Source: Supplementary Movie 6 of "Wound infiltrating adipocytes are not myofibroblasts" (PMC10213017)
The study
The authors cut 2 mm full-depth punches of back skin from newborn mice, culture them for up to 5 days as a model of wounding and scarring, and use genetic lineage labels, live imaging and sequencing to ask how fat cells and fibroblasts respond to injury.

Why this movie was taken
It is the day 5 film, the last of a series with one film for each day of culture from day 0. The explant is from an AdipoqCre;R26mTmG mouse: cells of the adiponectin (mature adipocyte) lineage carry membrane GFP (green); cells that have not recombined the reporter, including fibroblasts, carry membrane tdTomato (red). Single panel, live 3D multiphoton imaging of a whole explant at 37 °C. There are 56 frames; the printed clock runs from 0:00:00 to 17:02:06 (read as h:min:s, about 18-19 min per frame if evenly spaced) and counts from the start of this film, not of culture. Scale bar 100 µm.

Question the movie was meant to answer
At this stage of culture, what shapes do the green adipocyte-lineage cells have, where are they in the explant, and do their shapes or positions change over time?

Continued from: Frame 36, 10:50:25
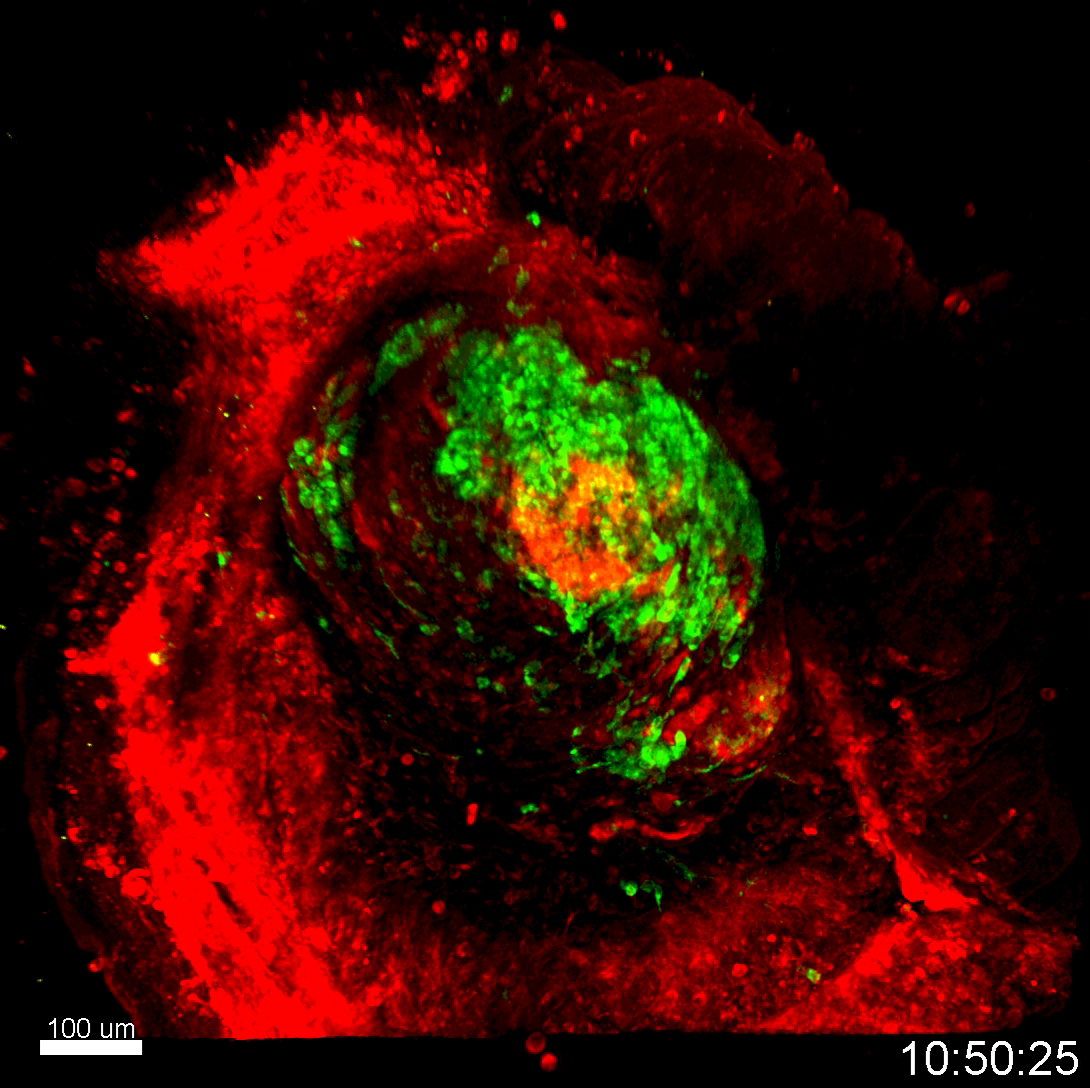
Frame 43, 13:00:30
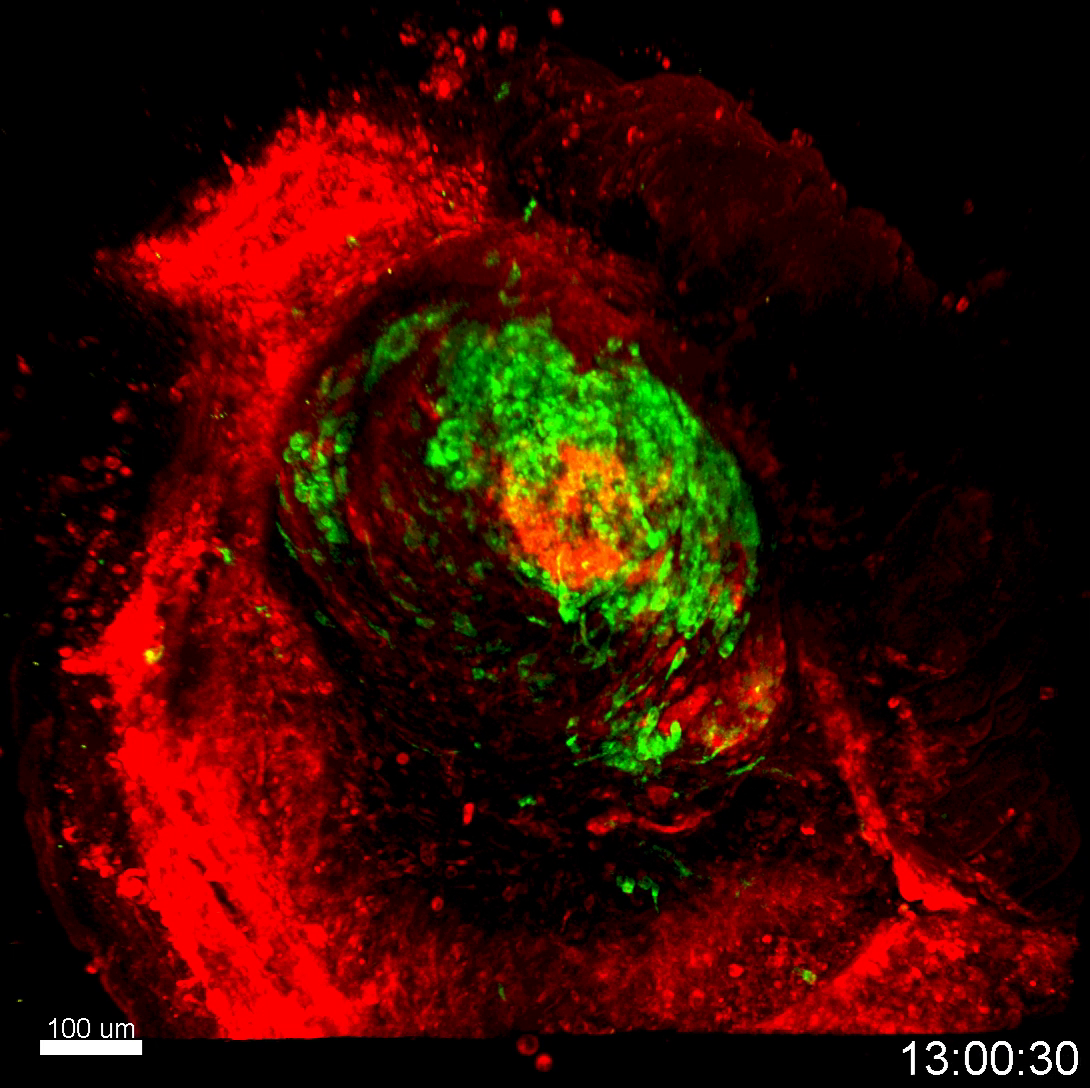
The mound keeps creeping at about the same rate, and its adipocyte-lineage cells are still carried as a group. Over 130 minutes the crescent and mixed-marker patch shift together by about 14 µm toward the opposite cluster and upper rim, against roughly 1 µm of rim drift. The opposite and lower clusters now follow in much the same direction, each by about 7 µm. This fits weak residual fibroblast pull on a yielding matrix, although slow tilting remains possible.

Adipocyte-lineage cells continue to elongate locally. The stalk below the mixed-marker patch thickens into a straight process about 40 µm long, the slender process on the opposite flank is joined by an upper segment and then spans about 90 µm, and between the lower cluster and the crescent a slender cell now reaches about 50 µm. A curved process beneath the lower cluster is also more distinct. They brighten and lengthen gradually while the crescent's overall brightness stays level, so protrusions are probably extending along the matrix, but movement into better view could look the same.

The two cells above the mound, overlapping earlier, separate again, so that compact outline was overlap rather than rounding up. Most cells in the crescent and opposite cluster stay rounded; I cannot trace one of them becoming a spindle.

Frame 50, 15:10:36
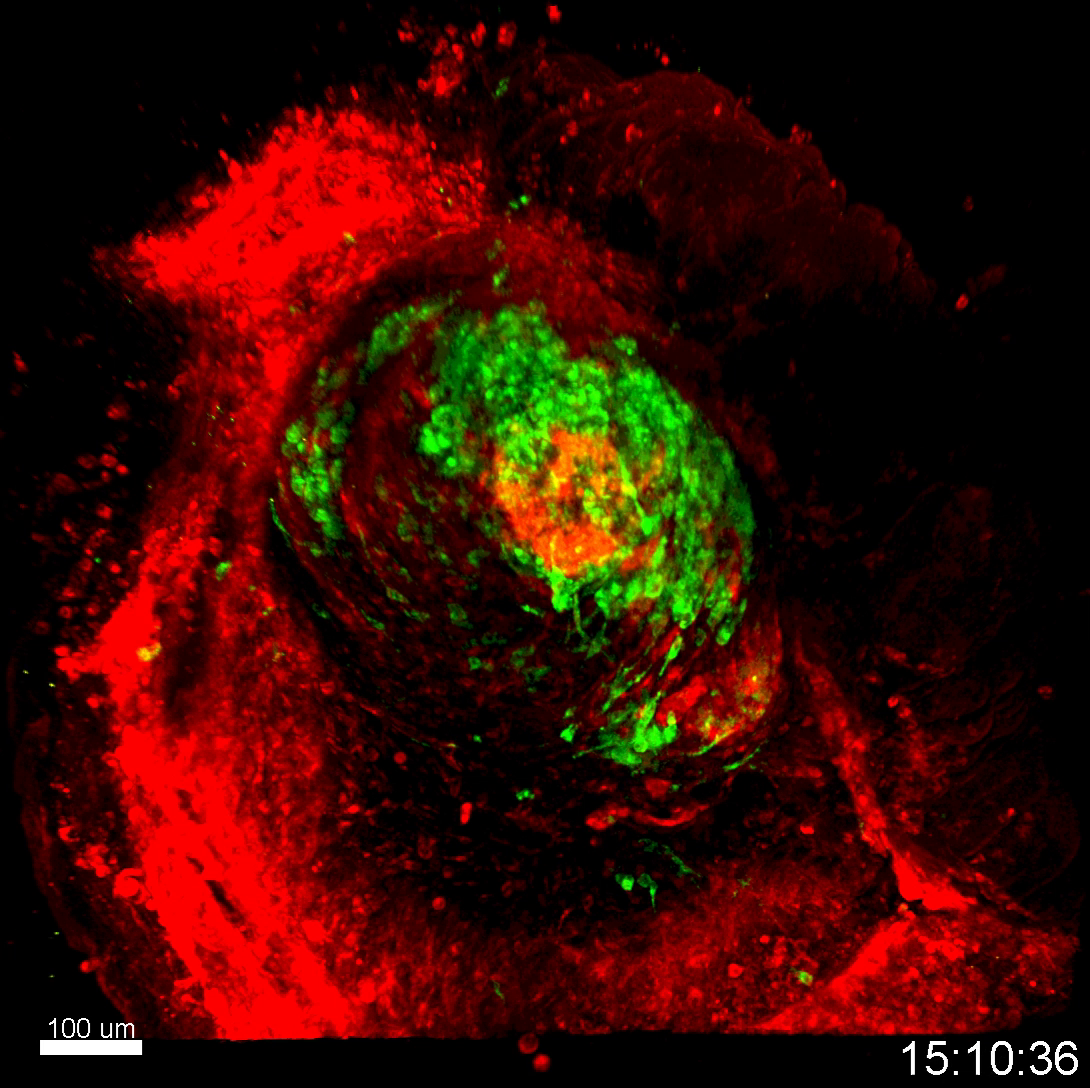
The mound is still creeping, without visibly speeding up or stopping, so at this late stage its adipocyte-lineage cells remain embedded in slowly yielding tissue. The crescent and mixed-marker patch travel together about 16 µm over 130 minutes, now mainly toward the upper rim, while the opposite and lower clusters follow by 6–7 µm and the outer rim hardly moves. The crescent is therefore drawing away from the slower lower cluster, and the spindle cells between them lie roughly along that line of separation. They become longer and brighter although the distance between the two groups grows by only about 2%, so passive stretch alone does not account for them; active extension along the matrix, or movement into view, must add to it.

The branching GFP-positive processes below the mixed-marker patch persist and move with it, which suggests real, matrix-anchored protrusions rather than a passing overlap. A thin GFP-positive streak beside that patch becomes clearer. Not every process is growing: one long process beside the lower cluster fades, and a compact cell near it becomes brighter.

In the inner rim, the small GFP-positive cell dims and stays within about 10 µm of its place until the very last frame, where it appears about 15 µm lower and rounder. One frame is too little to call this migration. Most crescent cells stay rounded, and I cannot trace one becoming a spindle.

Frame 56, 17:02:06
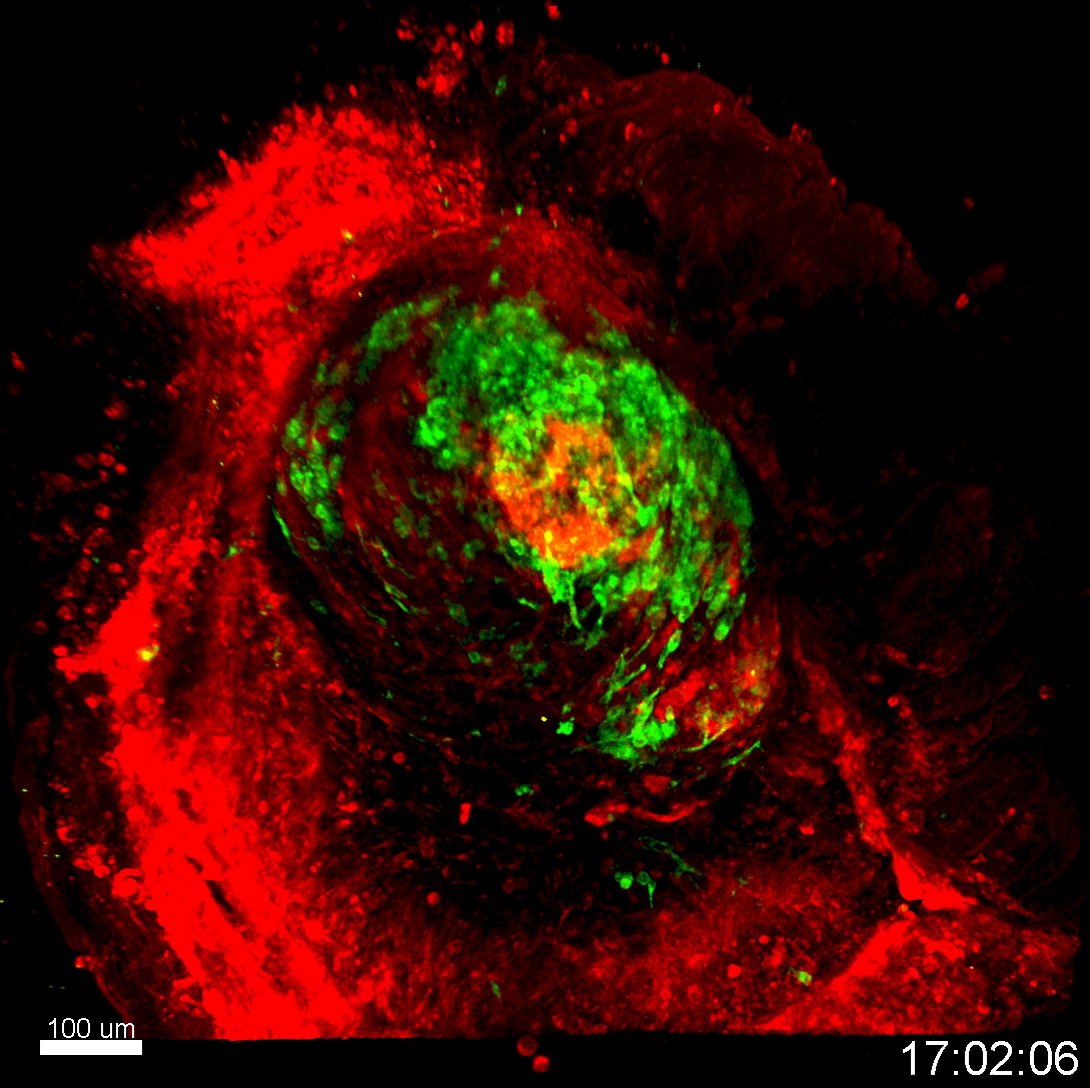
The adipocyte-lineage cells finish the film still carried by slowly yielding tissue. Over 112 minutes the crescent and mixed-marker patch creep together by about 10 µm, mainly toward the upper rim and slightly slower than before; the opposite and lower clusters move about 4 µm and the outer rim hardly at all. Weak residual fibroblast pull on the matrix still fits, with tilting not excluded.

The branching processes below the patch persist as a clearer fork, and the GFP-positive streak beside it remains. Slender cells bridging the lower cluster and the crescent reach about 55–60 µm, and cells on the flank below the opposite cluster stay slim and lie along its curved tracks, some branching. These elongated shapes have now lasted for hours and are probably real, though depth or rotation may exaggerate them. The inner-rim cell returns upward within one frame and then stays within about 10 µm of its earlier place, changing outline, so its apparent downward step did not last.

Many crescent cells remain rounded, though their dark interiors are less crisp, probably from depth. Across 17 hours, rounded and spindle cells coexist and mostly move collectively; some elongated cells lengthen, and one cell in the inner rim migrates on its own, but I cannot trace a rounded cell of the crescent becoming a spindle.

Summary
Day 5 skin behaves as a slowly deforming, mechanically connected tissue in which adipocyte-lineage cells are carried with their tdTomato neighbours. Movement peaks at about 30 µm per hour near 1:15–1:50, when the crescent sweeps toward the opposite cluster and that cluster slides down the flank. By 4:38 the mound has lost nearly a fifth of its projected area. From about 6:30 it creeps at 6–7 µm per hour without further shrinkage, turning toward the upper rim. From first frame to last, the mixed-marker patch travels about 107 µm and the upper crescent about 135 µm, while most of the outer rim shifts less than 10 µm. The lower cluster follows by about 60 µm, so it lags behind the crescent. In other explants filmed from 96 to 120 h, nuclei of both the adipocyte and the fibroblast lineage also move fastest in the first 1–3 h. Contractile fibroblasts pulling on shared matrix could explain this, since fascial fibroblasts contract such explants [PMC7648088], but force was not measured, and explant settling or tilting could contribute. Slender and branching GFP-positive processes emerge or lengthen from about 8:40 and persist to the end.

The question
Adipocyte-lineage cells are mostly small and rounded, with spindle-shaped and some branched cells. They occupy a dense crescent and smaller opposite and lower clusters in the central mound, with scattered cells between and a few outside it (0:00). Their positions change clearly, mostly collectively (compare 0:00, 2:28, 8:40 and 17:02). Rounded cells in the clusters largely keep their shape. At the edges, some cells or processes lengthen: on the opposite flank from about 40 to 90 µm (8:40–11:09), and between lower cluster and crescent from about 30 to 60 µm (7:26–17:02). Active extension is likely, but emergence from depth could mimic it. One inner-rim cell moves about 60 µm on its own course by 10:50. The movie answers shape types, location and collective movement clearly, but individual shape change and active migration only partly. I could not trace a rounded cluster cell becoming a spindle.

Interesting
First, the mixed-marker patch keeps roughly its size while travelling. Recently recombined cells retaining tdTomato could produce it, implying new adiponectin expression, but overlap in depth is likelier. Confidence is low; single optical sections and inducible, pulse-labelled AdipoqCreER would test this.

Second, the inner-rim GFP-positive cell leaves a tdTomato lobe at about 2:28, changes outline repeatedly, and slows after 8:40, while its neighbour stretches into a spindle by 6:30 and compacts again. It may be a dedifferentiated adipocyte migrating alone, though a GFP-carrying cell of another kind, or local folding, could contribute. Confidence is moderate for independent movement, low for identity; perilipin and PDGFRα staining with nuclear tracking would help.

Third, spindle and branched cells concentrate where the crescent borders the more slowly moving lower tissue, while rounded cells dominate the crescent's interior. The spindles lengthen far more than the 8% by which crescent and lower cluster separate after 8:40, so passive stretch alone seems insufficient. Local matrix may guide them, or distinct cell states may settle there. I am moderately sure of the pattern, not its cause; sparse labelling with collagen imaging, lipid and perilipin staining, and contractility inhibition could separate these.

